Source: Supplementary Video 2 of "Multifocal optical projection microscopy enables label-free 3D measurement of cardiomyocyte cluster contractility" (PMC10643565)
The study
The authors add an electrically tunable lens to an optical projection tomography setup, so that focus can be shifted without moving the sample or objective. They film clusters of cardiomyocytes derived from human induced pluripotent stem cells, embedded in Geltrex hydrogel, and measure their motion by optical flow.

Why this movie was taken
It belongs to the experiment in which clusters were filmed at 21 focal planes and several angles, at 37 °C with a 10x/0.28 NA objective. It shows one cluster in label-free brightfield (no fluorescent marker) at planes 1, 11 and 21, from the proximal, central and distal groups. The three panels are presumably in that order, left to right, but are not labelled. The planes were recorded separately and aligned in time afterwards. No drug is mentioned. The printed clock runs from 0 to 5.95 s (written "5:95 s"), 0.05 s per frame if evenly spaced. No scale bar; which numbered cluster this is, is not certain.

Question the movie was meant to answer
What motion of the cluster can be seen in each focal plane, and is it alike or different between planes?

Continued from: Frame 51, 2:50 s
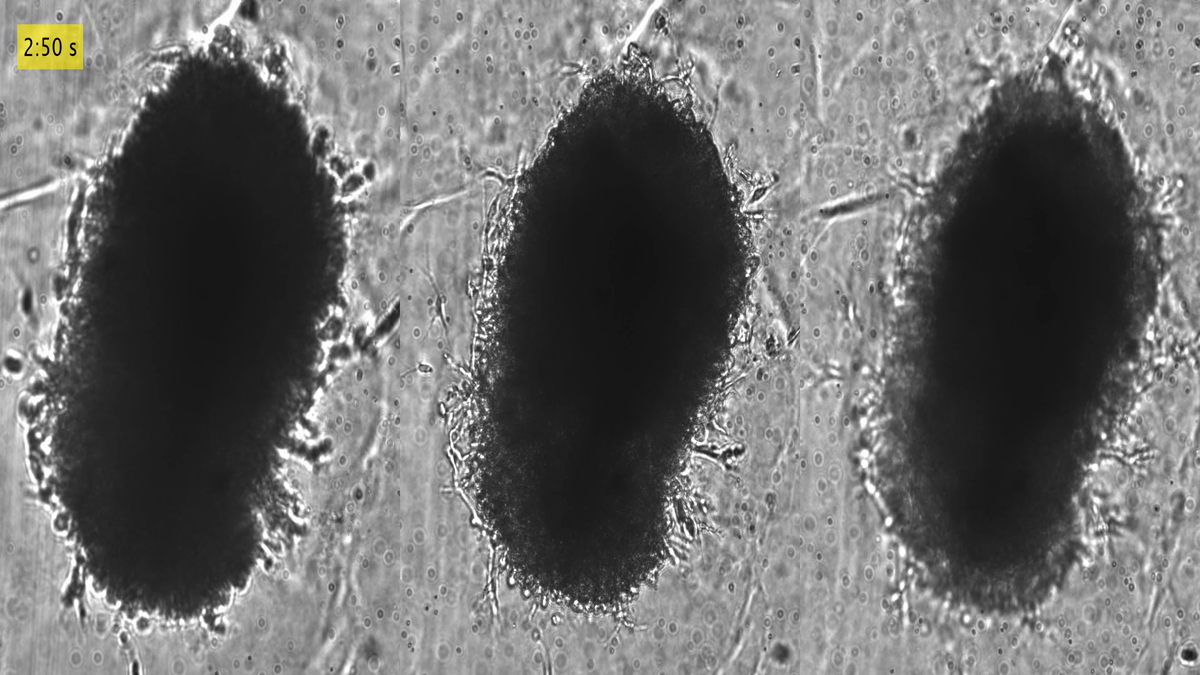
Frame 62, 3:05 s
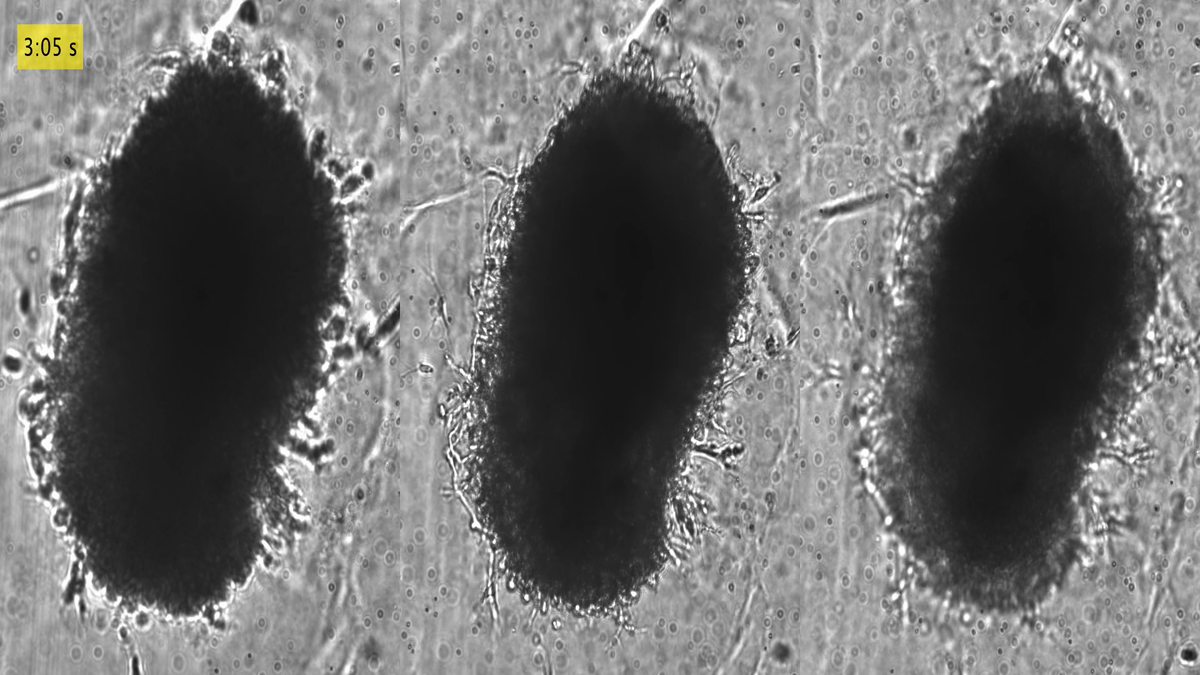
The proximal plane relaxes first, then the cluster rests, then the central plane starts its fourth beat. The proximal poles draw back and the waist widens from 2.50 to about 2.70 s, with half recovery at about 2.59 s. All planes are then almost still until 2.95 s. At 3.00–3.05 s the central plane's lower pole pushes outward, the flanks begin to close in, and the lower core loses its grain as the tissue moves; the upper pole has barely started. The proximal and distal planes stay at rest.

The central interval is about 0.97 s, so pacemaking remains regular there. The contracting tissue may scatter more light as it bunches, but the grain fades most while motion is fastest and partly returns while the body is still contracted, so motion blur and movement through focus explain most of it. The lower pole again leads, as in every beat so far, which suggests a stable site of early activation or a stable mechanical asymmetry.

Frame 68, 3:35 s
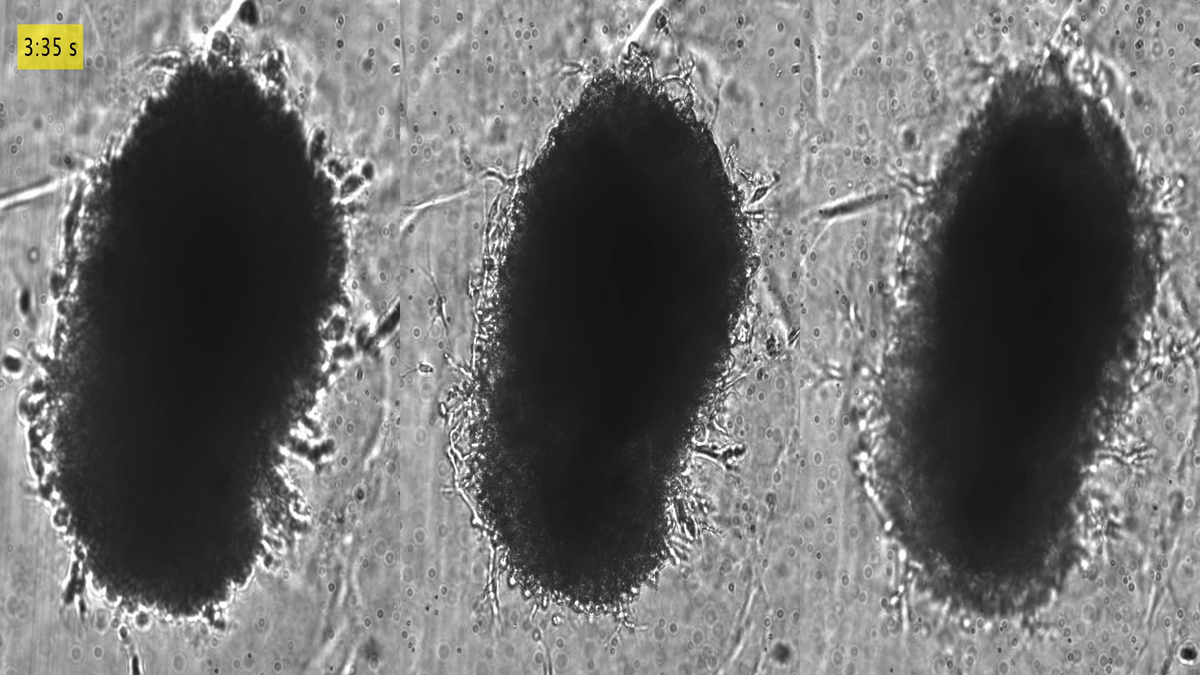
The central plane contracts fully and relaxes, and the distal plane then contracts in its turn. The central body is most deformed at 3.10–3.20 s, half recovered at about 3.27 s, and nearly at rest by 3.35 s, when the grain of its lower core has returned. The distal cells start at about 3.25 s and reach peak contraction at 3.35 s: both poles are pushed out and the waist drawn in, which also brings different rim cells into focus. The proximal plane remains in diastole.

The distal beat follows the central one by about 0.24 s, against none in the first beat and about 0.1 s in the second. The steady growth fits a cycle near 1.03–1.04 s in the distal recording and a shorter one in the central recording. Since the twitch has the same form and size in both, the difference lies in when pacemaking fired during each recording, not in how strongly each depth contracts.

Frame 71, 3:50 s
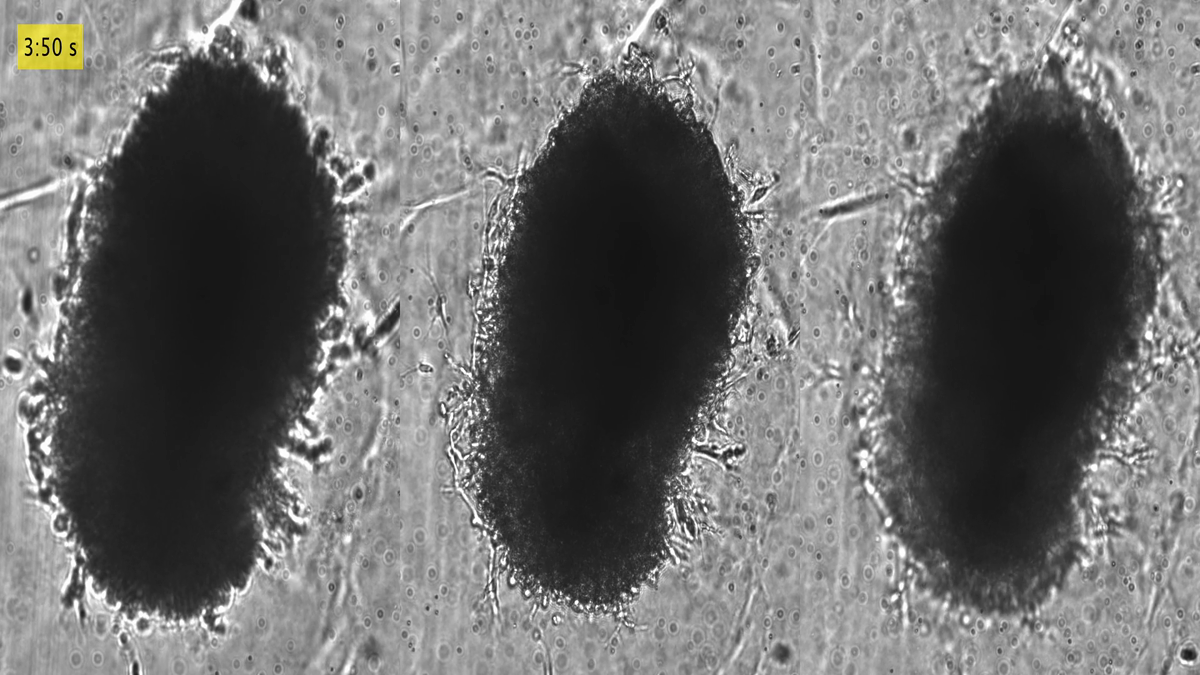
The fourth beat now runs in the proximal plane, while the distal plane relaxes and the central plane rests. The proximal lower pole moves outward at about 3.40 s, the upper pole follows by 3.45 s, and the waist narrows, so the cluster is close to peak contraction at 3.50 s. Tissue in the notch is drawn toward the core with the flank, and the branched processes at the border shift the same way. The distal plane has lost more than half of its deformation by 3.50 s, its poles drawing back and its fringe regaining its resting look.

The direction is the same as in every earlier beat, so this is shortening, not recoil. The proximal cycle is again about 1.07 s, and its onset now trails the central one by about 0.4 s. Such regularity within the plane, with a lag that grows each time, fits a slightly slower pacemaker rate during that recording.

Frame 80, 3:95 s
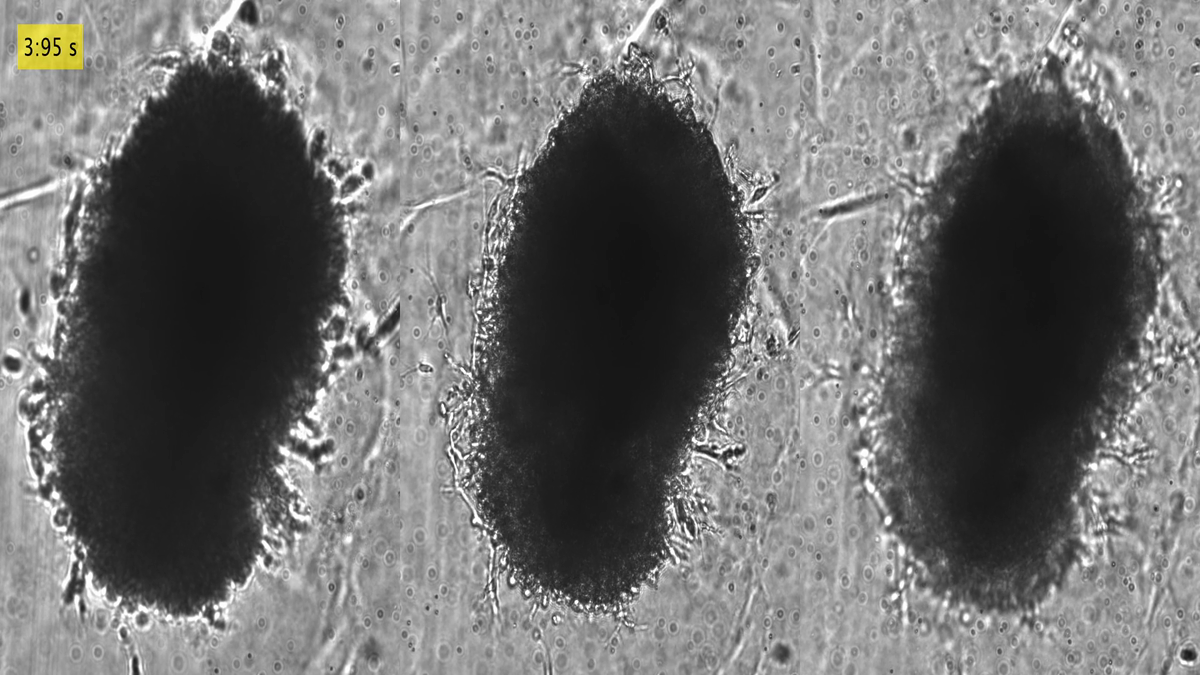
The proximal plane peaks, relaxes and joins the other two in diastole. Its deformation is greatest at about 3.50–3.55 s, is half gone at about 3.66 s, and has fallen to a slow tail by 3.75–3.80 s, as the poles draw back and the waist and its grainy fringe widen. The distal plane completes its relaxation by about 3.60 s. The central cells hold still throughout, and by 3.95 s all three planes show the resting shape.

This is full mechanical recovery after a full beat, so the proximal motion since 3.40 s was contraction followed by recoil. The pause before the next beat leaves time for calcium to be cleared and for pacemaking cells to depolarise again, though neither is visible here. With cycles near 0.97, 1.03 and 1.07 s, the central plane should contract first, at about 4.0 s, then the distal and the proximal.

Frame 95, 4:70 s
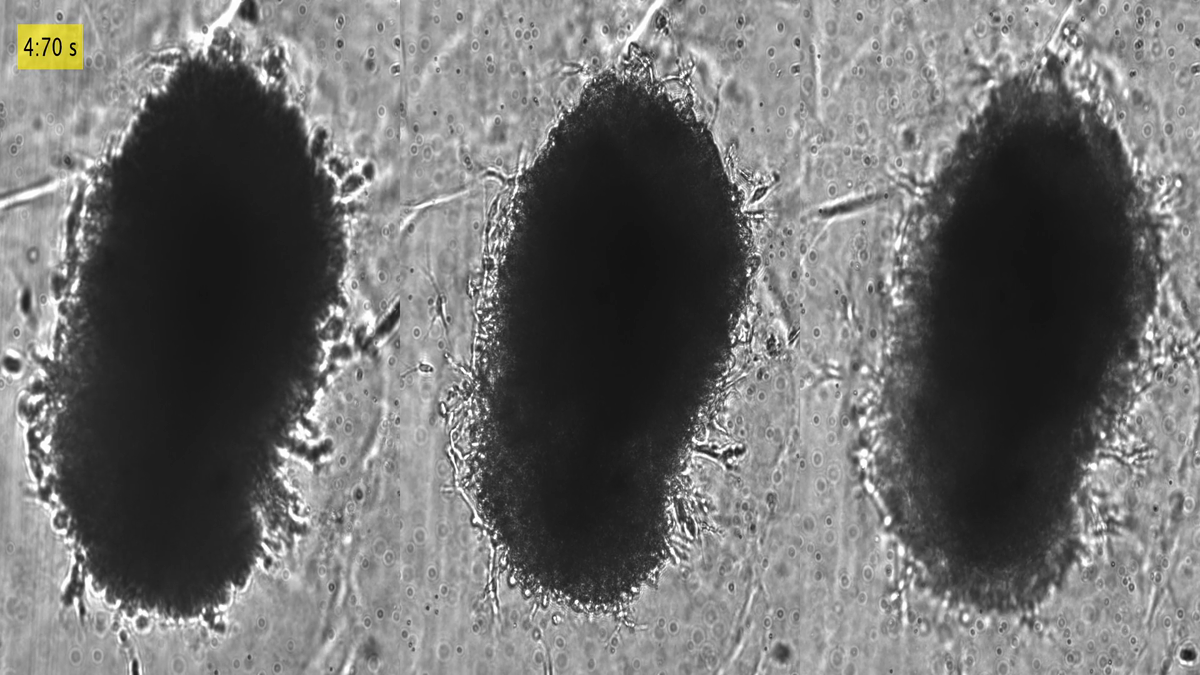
The cluster makes a full fifth beat in every plane, each at its own time. The central plane contracts at about 4.00 s, peaks at 4.10–4.15 s and is back near rest by 4.35 s. The distal plane contracts at about 4.30 s, peaks at 4.40 s and recovers by 4.60 s. The proximal plane starts at 4.45 s, peaks at about 4.60 s, and at 4.70 s is relaxing with most of its deformation still present.

Each beat is as large as the earlier ones and has the same form: lower pole first, then upper pole, both outward, with the waist drawn in. The central beat is over before the distal and proximal ones are under way, which would be hard to explain in one well-coupled body filmed at a single time. The offsets of about 0.3 and 0.5 s continue to grow, so the recordings probably caught slightly different spontaneous rates. Slow sideways drift of the whole proximal field between beats is unrelated to contraction.

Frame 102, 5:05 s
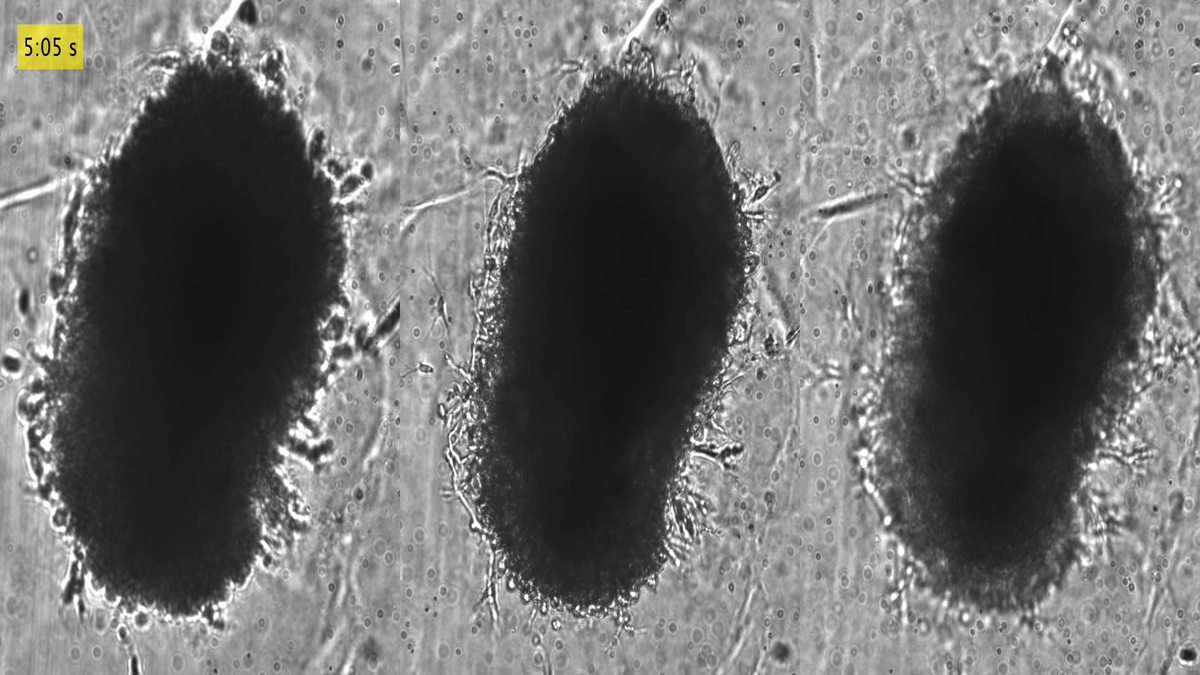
The proximal plane finishes relaxing, the cluster rests, and the central plane starts its sixth beat. The proximal poles draw back and the waist widens until about 4.85 s. The central cells stay almost motionless until 4.95 s; at 5.00 s the lower pole streaks outward, moving fast enough to blur within one exposure, and by 5.05 s the upper pole is moving out too and both flanks are closing in. The distal and proximal planes remain at rest.

The smear matches the one at 0.15 s, and five intervals lie between, giving a mean central cycle of about 0.97 s. The intervals lengthen slightly, from about 0.93 to 0.99 s, so spontaneous pacemaking slows a little even within this recording. The branched processes at the border are drawn inward with the flank, by more than half as much, while the gel farther out moves less, as expected if contraction strains an elastic matrix attached to the cluster.

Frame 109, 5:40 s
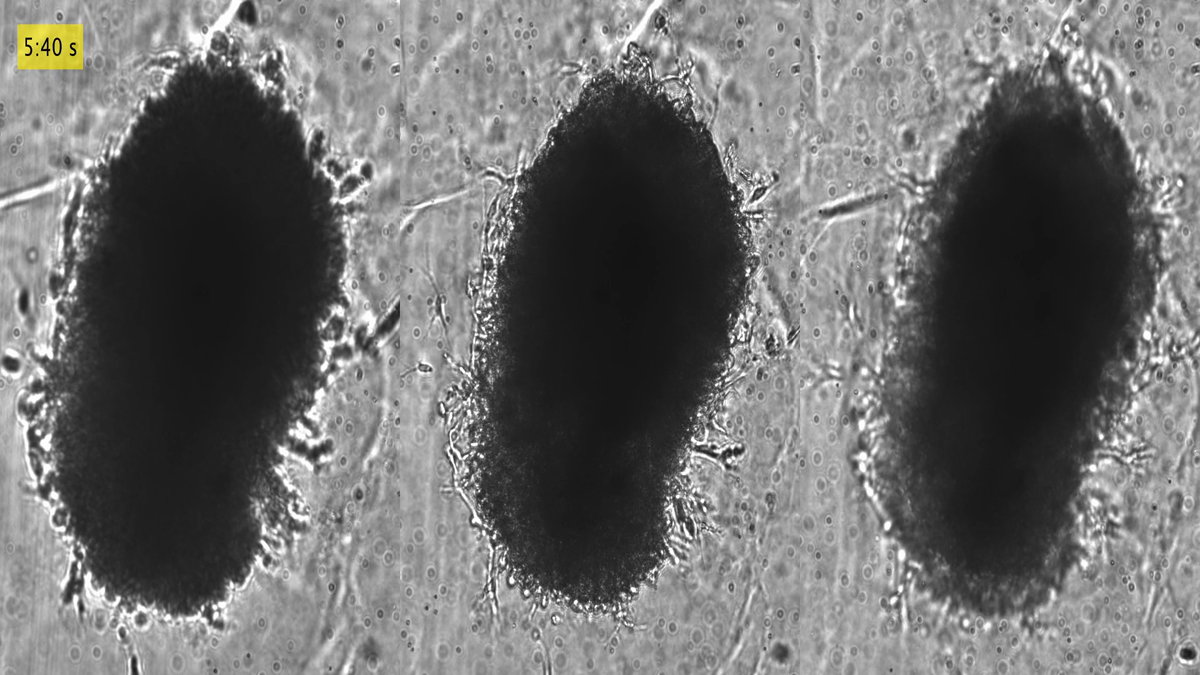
The central plane completes its sixth contraction and relaxes, and the distal plane then contracts. The central body is at its longest and narrowest at about 5.10–5.15 s, half recovered at about 5.25 s, and nearly at rest by 5.40 s, with the grain of its core restored. The distal cells start at about 5.30 s: the lower pole moves first, the upper pole follows, the waist narrows, and the plane is near peak contraction at 5.40 s. Its fringe darkens and softens because the tissue is moving.

The central twitch rises in about 0.1 s and takes longer to recover, an asymmetry that fits near-synchronous activation followed by slower calcium removal and cross-bridge detachment. The distal twitch matches it in size and duration but follows by about 0.33 s. The proximal plane does not contract in this interval and shows only slow sideways drift of the whole field.

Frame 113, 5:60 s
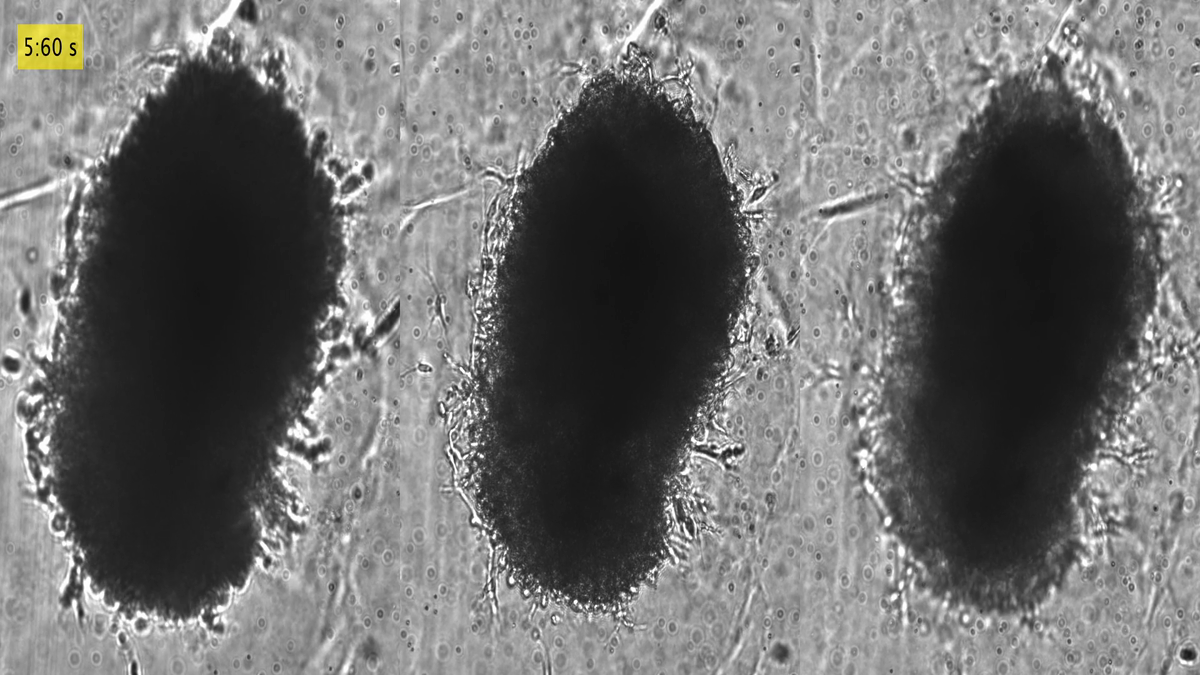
The proximal plane begins its sixth contraction while the distal plane relaxes and the central plane rests. The proximal lower pole pushes outward at about 5.55 s; by 5.60 s the upper pole is following, the waist is narrowing, and the lower core has lost its fine grain as the tissue moves. Tissue in the notch and the processes at the border are drawn toward the core with the flank. The distal plane peaks at about 5.45 s and has lost about four fifths of its deformation by 5.60 s. The central cells hold their resting shape.

Proximal onsets near 0.20, 1.25, 2.35, 3.40, 4.45 and 5.55 s give a cycle of about 1.07 s, against about 0.97 s centrally, so the lag between them has grown from about 0.05 to 0.55 s. A constant conduction delay cannot do that. The cluster probably paced itself slightly more slowly while the proximal plane was filmed; an error in the time base of one recording is the other possibility.

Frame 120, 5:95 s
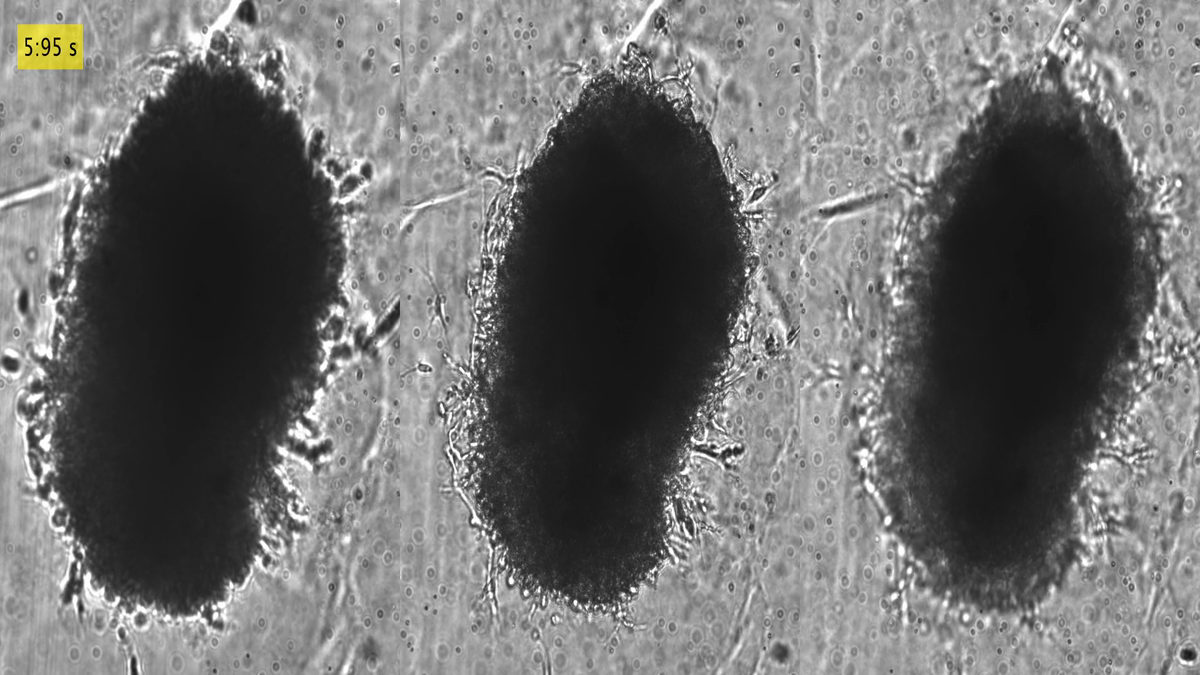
The proximal plane peaks and relaxes, and the central plane appears to start a seventh beat as the movie ends. The proximal body is most elongated at about 5.65–5.70 s, half recovered at about 5.80 s, and close to its resting form by 5.95 s, although its whole field has drifted slightly sideways. The distal cells finish relaxing by about 5.75 s and stay still. In the last frame the central plane's lower pole edges outward and its lower core loses some grain, the same first sign that preceded the second beat, at the time expected from its cycle.

Every plane has therefore gone through six full beats with the same motion: poles outward with the lower one leading, waist inward, then recoil to the starting shape. The planes differ mainly in cycle length, about 0.97 s centrally, 1.03 s distally and 1.07 s proximally. Because they were recorded separately, those differences need not mean that depths beat independently.

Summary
The system is a compact cluster of human stem-cell-derived cardiomyocytes anchored in hydrogel. In such tissue, pacemaking cells trigger action potentials, gap junctions spread them, calcium activates the sarcomeres, and calcium removal allows relaxation. This movie shows only the resulting motion, mostly at the rim, because the core blocks the light.

Every plane goes through six full beats. In each, the poles push outward and the waist draws in, making the body about 2–3% longer and about 2–2.5% narrower within 0.1–0.15 s; it then recoils, most of the way within about 0.2–0.25 s, and rests. Contraction starts near 0.15, 1.10, 2.05, 3.00, 4.00 and 5.00 s in the central plane, 0.15, 1.20, 2.20, 3.25, 4.30 and 5.30 s in the distal, and 0.20, 1.25, 2.35, 3.40, 4.45 and 5.55 s in the proximal. A seventh central beat seems to begin in the last frame. Border processes are pulled in with the flanks, and the gel beyond them less so. The outline ends much as it began, apart from slow drift of the field.

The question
The movie answers this well. The motion is alike in all three planes: the same pattern, nearly the same amplitude, and about 0.2 s between half contraction and half relaxation. It is easiest to see in the central plane, where the rim is sharpest. The planes differ in cycle length: about 0.97 s centrally, 1.03 s distally and 1.07 s proximally. The beats start together because the recordings were aligned to the first contraction, then drift apart until the proximal plane trails the central one by about 0.55 s. Separate recording means that this cannot show depths beating out of step.

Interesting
First, the cluster lengthens as it contracts. Muscle keeps its volume, so cells arranged around the girth would squeeze tissue toward the poles; a tilt, or softer gel at the ends, could contribute. I am confident of the motion, less so of the cause. Staining for actinin or troponin T to map fibre direction, with beads in the gel to map strain, would test it.

Second, the lower pole moves about 0.03–0.05 s before the upper one in every beat and plane, yet both recover almost together. Activation may begin near that pole, or that end may be freer to move. Confidence in the order is fairly high and in the cause low. Fast voltage or calcium imaging would decide.

Third, beating rate differs between recordings. The central plane itself slows from 0.93 to 0.99 s per beat, and what appears to be the same cluster, filmed at two other angles, beats about every 0.92 and 0.85 s. Drifting spontaneous pacemaking is therefore the likelier cause, with an uneven time base as the alternative. An electrode reference during all recordings would settle it.

